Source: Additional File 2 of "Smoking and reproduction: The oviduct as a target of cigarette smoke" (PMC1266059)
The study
The authors review how the oviduct handles oocytes and embryos, and whether cigarette smoke affects this. One test system is the hamster infundibulum, the ciliated end of the oviduct nearest the ovary, kept in vitro as an explant. An oocyte cumulus complex (an oocyte surrounded by cumulus cells and extracellular matrix) is placed on its outer surface and filmed.

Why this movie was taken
It compares two preparations side by side. Left panel: infundibulum treated with sidestream smoke (smoke from the burning end of a cigarette) in solution. Right panel: untreated control. The complex is stained blue; the dye is not named. The pale tissue is the infundibulum. The opening into the oviduct, the ostium, is not labelled. The observation lasts about 10 s over 151 frames. Smoke dose, exposure time, temperature and scale are not stated, and no clock or scale bar is printed.

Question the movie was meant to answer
How does the position of the complex on the infundibulum change over time in each preparation, and do the two differ?

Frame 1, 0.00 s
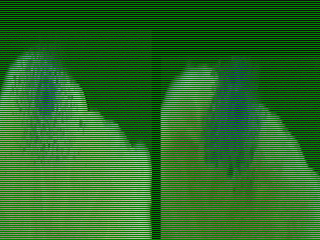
The hamster infundibulum collects the ovulated oocyte with its ciliated outer epithelium. In work on this preparation, the sticky extracellular matrix between the cumulus cells, rich in hyaluronan, attaches to the tips of the cilia, and their coordinated beat carries the whole complex over the surface to the ostium. Pickup therefore needs a balance: adhesion firm enough for the cilia to grip, yet weak enough to break and re-form as the complex advances. The experiment asks whether sidestream smoke disturbs that transport. Slower travel could reflect a weaker beat or altered adhesion, and individual cilia are not resolved here, so displacement of the complex is the main readout.

At the start, both complexes lie on the epithelium. On the smoke-treated infundibulum, the complex sits near the tip of a lobe, with a dense core, probably around the oocyte, and a wide halo of scattered specks, probably cumulus cells dispersed in matrix. On the control, the complex is larger or more compactly stained, stretched over the tissue margin with one ragged end lying on the epithelium, which may mean the matrix is already under traction. The starting positions and shapes differ, so each complex must be judged against its own tissue. One frame cannot show movement, and the ostium's location remains unknown.

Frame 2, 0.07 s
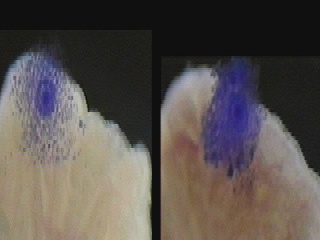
Neither complex has measurably moved over its infundibulum in these 0.07 s, and both tissue margins hold their place; the large change in appearance is a decoding fault clearing. So short an interval cannot separate intact from impaired transport: the cilia could beat at most about once at rates typical of mammalian oviducts, and each beat would carry the complex only a tiny distance.

The clearer view does refine the starting state. On the control, the stained matrix is drawn into streaks along the complex's long axis, with part of it projecting beyond the epithelial margin and a second dense region near that free end. The streaks may be matrix stretched between points of ciliary attachment or during placement, but the coarse lengthwise sampling of the picture also draws out small specks in both preparations, so they are weak evidence of tension. The second dense region may be folded matrix or another oocyte. On the smoke-treated infundibulum, the complex keeps one compact core within its sparse halo, overlying lengthwise mucosal folds.

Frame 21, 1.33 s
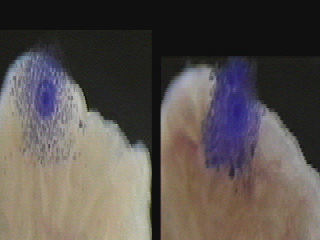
The untreated complex is probably just beginning to yield to ciliary pull at its ragged end. Over about 1.3 s this end creeps along the epithelium by roughly 4% of the complex's length, while the epithelium ahead of it shifts slightly the opposite way, so the matrix gains about 6% of its length over the tissue. The dense core and the projecting end make no such advance. The front is therefore starting to pull away from the core, which suits an elastic matrix gripped first where it lies on cilia, although recoil of matrix stretched during placement could start the same movement.

At rates typical of mammalian oviducts, beating cilia would have completed many strokes by now, so most of their pull is probably still taken up by stretch and adhesion and not yet by carriage of the whole complex.

On the smoke-treated infundibulum, core and halo show at most a trace of movement against the folds, less than a tenth of a core width. With the untreated core also nearly still, this cannot yet be blamed on smoke.

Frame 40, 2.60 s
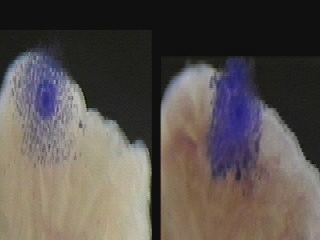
On the untreated infundibulum, the front of the complex now clearly slides and the complex deforms. The ragged end advances farther from the free margin by about a tenth of the complex's length and moves slightly toward its midline, its flank draws in, and the part projecting past the margin narrows. The dense core moves far less. The nearby margin shifts slightly the opposite way, so this is matrix sliding over tissue, not drift of the whole explant.

Cilia beneath the matrix are probably pulling on it, with its elastic network stretching before the core follows; local release of adhesion or recoil of stretched matrix could also contribute. The ragged end is probably the leading edge, although the unlabelled ostium leaves the direction of pickup unconfirmed.

On the smoke-treated infundibulum, the core gains only about a tenth of its own width on the folds and margin, which themselves drift slightly toward the lobe tip. The slower start fits impaired transport, but cannot separate weak beating from altered adhesion or different starting placement.

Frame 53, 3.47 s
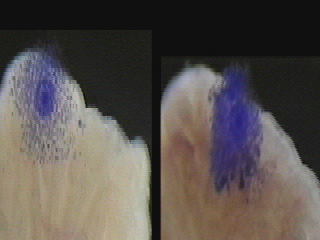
On the untreated infundibulum, the cilia are probably now hauling the whole complex. The ragged leading end advances farthest from the free margin, the dense core follows over a shorter distance, and the projecting end is drawn inward at least as far as the core and narrows. Motion is slow at first and quickens in the second half. This supports an elastic matrix that stretches at its gripped front before pulling core and rear along together. On one flank, a pale gap opens between the main body and a stained strand, so the matrix is probably thinning or releasing its grip there.

The tissue is no longer a fixed reference: the margin beside the complex draws back in the same direction, while the lobe tip across from it barely moves. About half of the core's displacement is therefore shared with the tissue, from traction through adhesion, smooth muscle contraction or slight explant shift. The leading end still outpaces the tissue.

On the smoke-treated infundibulum, the wall itself now moves, with folds and margin shifting toward the lobe tip. The core is carried part of the way with them and gains only a trace over the epithelium, which widens the difference without identifying its cause.

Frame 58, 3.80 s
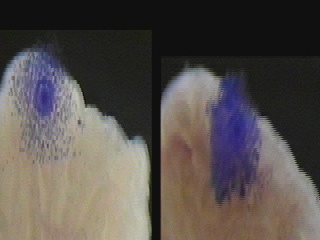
On the untreated infundibulum, transport is now sustained: the whole complex moves together in nearly even steps, without the slow start seen earlier. The leading end still travels farthest, while the dense core and projecting end follow over roughly similar, shorter distances. The force has therefore probably spread through the matrix to the rear, with the front still stretching slightly. Such smooth motion fits many cilia gripping and releasing out of step, though individual beats are not resolved.

The detached-looking strand beside the pale gap moves along with the main body, so it is probably still tethered; this weakens my suggestion that the matrix there was letting go. The nearby margin draws back about two-thirds to three-quarters as far as the core, and the mucosa on the far side and the lobe tip shift less. Much of the core's displacement is thus shared with a deforming or shifting wall, and the leading end gives the clearer evidence of sliding.

On the smoke-treated infundibulum, folds and margin keep shifting toward the lobe tip and the core rides with them, gaining no measurable ground, so here wall movement occurs without a travelling complex.

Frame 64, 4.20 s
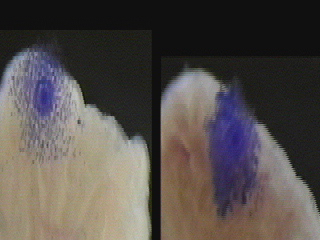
On the untreated infundibulum, the cilia are probably still hauling the complex steadily, with more of its rear coming onto the tissue. The leading end keeps advancing fastest, at roughly a third of the complex's length per second. The part projecting beyond the margin is drawn in and tapers to a thin tip, its broad shoulder moving somewhat farther than the dense core does. Matrix that was free of the epithelium is therefore closing up on the core, probably through elastic recoil or because cilia nearer the margin gain grip.

The tissue qualifies how much of this is sliding. The adjacent margin retreats almost as far as the core advances, and a darker mucosal patch beside the complex, perhaps vascular, shifts the same way, while the opposite lobe shifts less. Much of the core's movement is thus shared with locally deforming tissue; the leading end and rear show the sliding better. Adhesive drag or muscle contraction could pull the wall.

On the smoke-treated infundibulum, folds and margin reach the far point of their shift toward the lobe tip, about a third of a core width from where they began, with the core lagging behind them. The wall can therefore move without a travelling complex, which makes muscle contraction or explant shift plausible on the control too.

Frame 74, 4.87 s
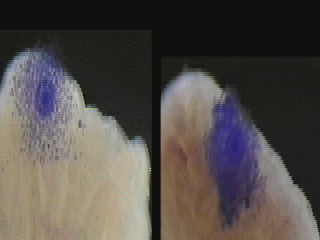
The untreated infundibulum keeps drawing the complex inward, probably through ciliary traction focused on a narrowing front. The leading end advances farthest and tapers from a blunt, ragged edge to a point, while a neighbouring strand lags behind it. Pull is therefore uneven across the front, either because cilia grip some matrix more firmly or because the network gathers as it stretches. The rear follows, so less of the complex projects beyond the tissue and its outline becomes spindle-like.

The dense core moves no farther than the adjacent margin, so sliding of the core itself is not demonstrated over this interval. The opposite lobe and fold shift less, which favours local wall deformation over pure explant drift. Adhesive drag or muscle contraction could still explain it.

On the smoke-treated infundibulum, the wall reverses at about 4.5 s: folds, margin and lobe edge begin to return from their shift toward the lobe tip, and the core moves the same way, slightly farther. Such a reversal fits a contraction relaxing, or the explant rocking. The complex gains only a trace of ground, and whether its cilia are beating remains unknown.

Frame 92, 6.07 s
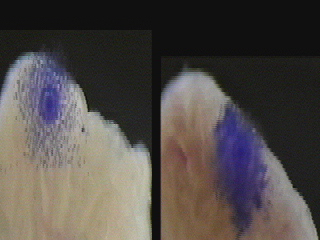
On the untreated infundibulum, the cilia have probably now gathered nearly the whole complex onto the epithelium while turning it. The leading tip and its side strand swing obliquely toward the outer margin, so the long axis comes closer to parallel with that edge. This could reflect the local direction of ciliary beat or firmer grip on that side. The rear follows inward, leaving little matrix beyond the tissue. The core advances too, while the lobe tip and darker mucosal patch stay almost still and the nearby margin retreats less than the leading tip advances. Sliding is therefore clearer than in the last interval, although wall deformation still contributes.

On the smoke-treated infundibulum, folds, margin and lobe edge travel back to about their starting place, carrying the core and halo with them, so most of this movement belongs to the wall. The core also moves sideways toward the lobe's free edge by about a tenth of its width more than the tissue does. The matrix therefore slips slowly over the epithelium, without visible stretching. That fits weak ciliary drive or adhesion that releases only slowly, and the movie cannot choose between them.

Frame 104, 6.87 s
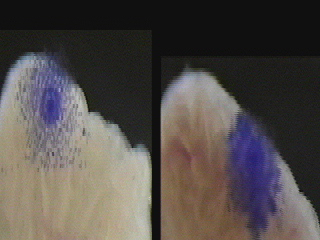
On the untreated infundibulum, the cilia are probably now carrying the complex as a nearly coherent unit, with much less stretching than when movement began. After a brief slow start, the core, ragged leading end and rear travel at a fairly steady pace by broadly similar distances. They move partly along the tissue but mostly sideways toward its outer margin, uncovering epithelium on the inner side and narrowing the bare strip beside the edge. The nearby margin and the mucosa on the inner side shift the same way but less than the core, making this the clearest evidence so far that the core itself slides over the epithelium.

A cohesive matrix gripped at many sites could share the load this way. The sideways path probably reflects local beat direction, although tissue curvature or uneven adhesion could also steer it, and the ostium remains unseen.

On the smoke-treated infundibulum, the core drifts only slightly, but about twice as far as the nearby folds and margin. The gain is near a twentieth of a core width, so any transport there is very slow.

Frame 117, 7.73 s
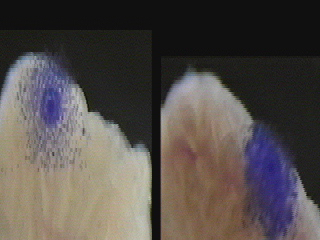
On the untreated infundibulum, the cilia are probably still carrying the complex as one cohesive body, now around the curved outer flank of the tissue. Core and rear travel together at a fairly steady pace, obliquely along and toward the outer margin. The bare strip beside the core narrows almost to nothing, while the front moves out of view. The lobe tip, nearby margin and inner mucosa shift the same way but clearly less than the core, the inner mucosa by no more than about two-fifths as much, so sliding again exceeds tissue movement.

Behind the rear inner flank, newly uncovered epithelium shows a pale, wrinkled strip with faint dark strands. It may be thin matrix peeling from cilia, or mucosa dragged by adhesion before release. Either would fit grip being broken at the back as the complex advances, but detachment is not resolved.

On the smoke-treated infundibulum, the tissue is almost still and the core gains only about a twentieth of its width over it. The slow creep continues, with no sign of delayed pickup gathering speed.

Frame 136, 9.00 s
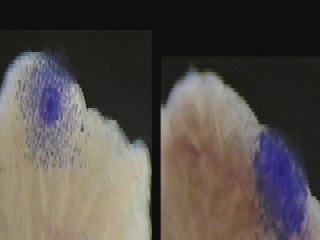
On the untreated infundibulum, the complex is still travelling obliquely toward the outer flank, but it slows: most of the core's advance comes in the first half, then it creeps. The nearby margin moves the same way by roughly two-thirds as much, while the lobe tip stays almost still. Wall deformation therefore accounts for much of this displacement, with a smaller component of sliding. The stained mass now covers nearly all the bare strip beside its core, so apparent slowing may partly be foreshortening as the complex rounds the curved edge. Weaker net ciliary pull or drag from unreleased attachments is also possible.

Fine dark strands at the rear inner flank travel with the complex, separated from it by a pale gap. They are probably stretched matrix still tethered to it, which makes matrix a better reading than dragged mucosa alone.

On the smoke-treated infundibulum, folds and margin shift toward the lobe tip again, so the wall movement repeats, perhaps as slow muscle contraction. The core goes only about half as far with them, so it again slips over the epithelium, by about a tenth of its width.

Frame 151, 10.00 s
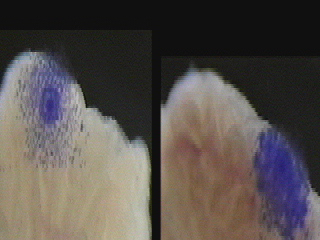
On the untreated infundibulum, the complex no longer advances. Its core now drifts slowly back toward the lobe tip by about 4% of its starting length, and the mucosa beside it drifts the same way by a similar amount, so the complex is riding on a moving wall with little sliding left. Foreshortening, which I offered for the earlier slowing, cannot by itself explain this reversal. The cilia may still be beating, with their pull balanced by unreleased adhesion; the fine tethering strands at the inner flank persist. The wall's return fits muscle relaxing, elastic recoil or explant shift. The front remains out of view, so movement there cannot be excluded.

On the smoke-treated infundibulum, the folds also shift toward the lobe tip while the core stays put, so it again gains slightly on the epithelium. Over ten seconds it has crept about six-tenths of a core width away from the lobe tip, roughly a tenth of the stained complex's length, against about six-tenths of its starting length for the control measured from its inner mucosa. That fits impaired pickup after smoke, but one pair with different starting placements cannot separate weak beating from altered adhesion.

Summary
The infundibulum picks up an oocyte cumulus complex by ciliary transport. In other work on this preparation, ciliary tips attach to the matrix and their beat draws the complex toward the ostium, with grip repeatedly made and broken. In mice, pickup fails when cilia are stopped but continues when peristalsis is blocked (PMC13128679). Here, on the untreated tissue, the leading matrix was already creeping by 1.3 s and slid clearly by 2.6 s. Core and projecting rear followed together by 3.5 s, consistent with an elastic matrix stretching at its gripped front first. By 6.1 s nearly the whole complex lay on the epithelium and was turning. From 6.9 s it travelled obliquely, as a cohesive body, to the outer flank, slowing by 9 s; by 10 s it was drifting slightly back with the wall. The wall also moved, so not all of this displacement was sliding. On the smoke-treated tissue, the core and halo crept over the epithelium through most of the movie, but slowly, while the wall itself shifted to and fro. Ciliary beating was not visible in either preparation.

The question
The control complex changes position far more. Measured from its inner mucosa, its core travels about six-tenths of the complex's starting length, from beside the lobe tip to the outer flank, uncovering epithelium behind it (2.60, 4.20, 6.87 and 10.00 s). Measured from its margin, notches and folds, the smoke-treated core moves away from the lobe tip by about six-tenths of a core width, roughly a tenth of the stained complex's length. Transport there is slow, not absent.

The movie answers clearly that these two preparations differ, but only partly whether smoke causes the difference. It shows one pair with different starting shapes and placements, no common scale and no view of the ostium. It cannot separate weak beating from altered adhesion.

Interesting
1. Both walls move. The control wall draws inward from about 3 to 5.5 s, moves outward from about 6 to 9 s, then drifts back toward the lobe tip. The smoke-treated wall shifts toward its lobe tip until about 4.5 s, returns by about 7 s and shifts again, with hardly any complex transport. In the paper's other movie, the tissue also sways before the complex enters view. Muscle contraction or explant shift is therefore likely to contribute, with adhesive drag possibly adding to the larger control movement. Confidence is high for the movement, low for its cause. Test by tracking surface beads with and without a complex, and with a muscle relaxant.

2. The control complex starts front first, then travels cohesively and stops advancing. Motion may need matrix tension to build and may stall where attachments fail to release. Confidence is moderate for the sequence, low for the stall, since the front leaves view. Test with longer, wider filming, matrix softening and adhesion-force measurements.

3. The smoke-treated complex has a compact core in a dispersed halo, already present at the start, and the halo creeps along with the core. Poor matrix cohesion could transmit ciliary pull badly, independently of smoke. Confidence is low. Test by swapping matched complexes between tissues while measuring beat frequency and adhesion.

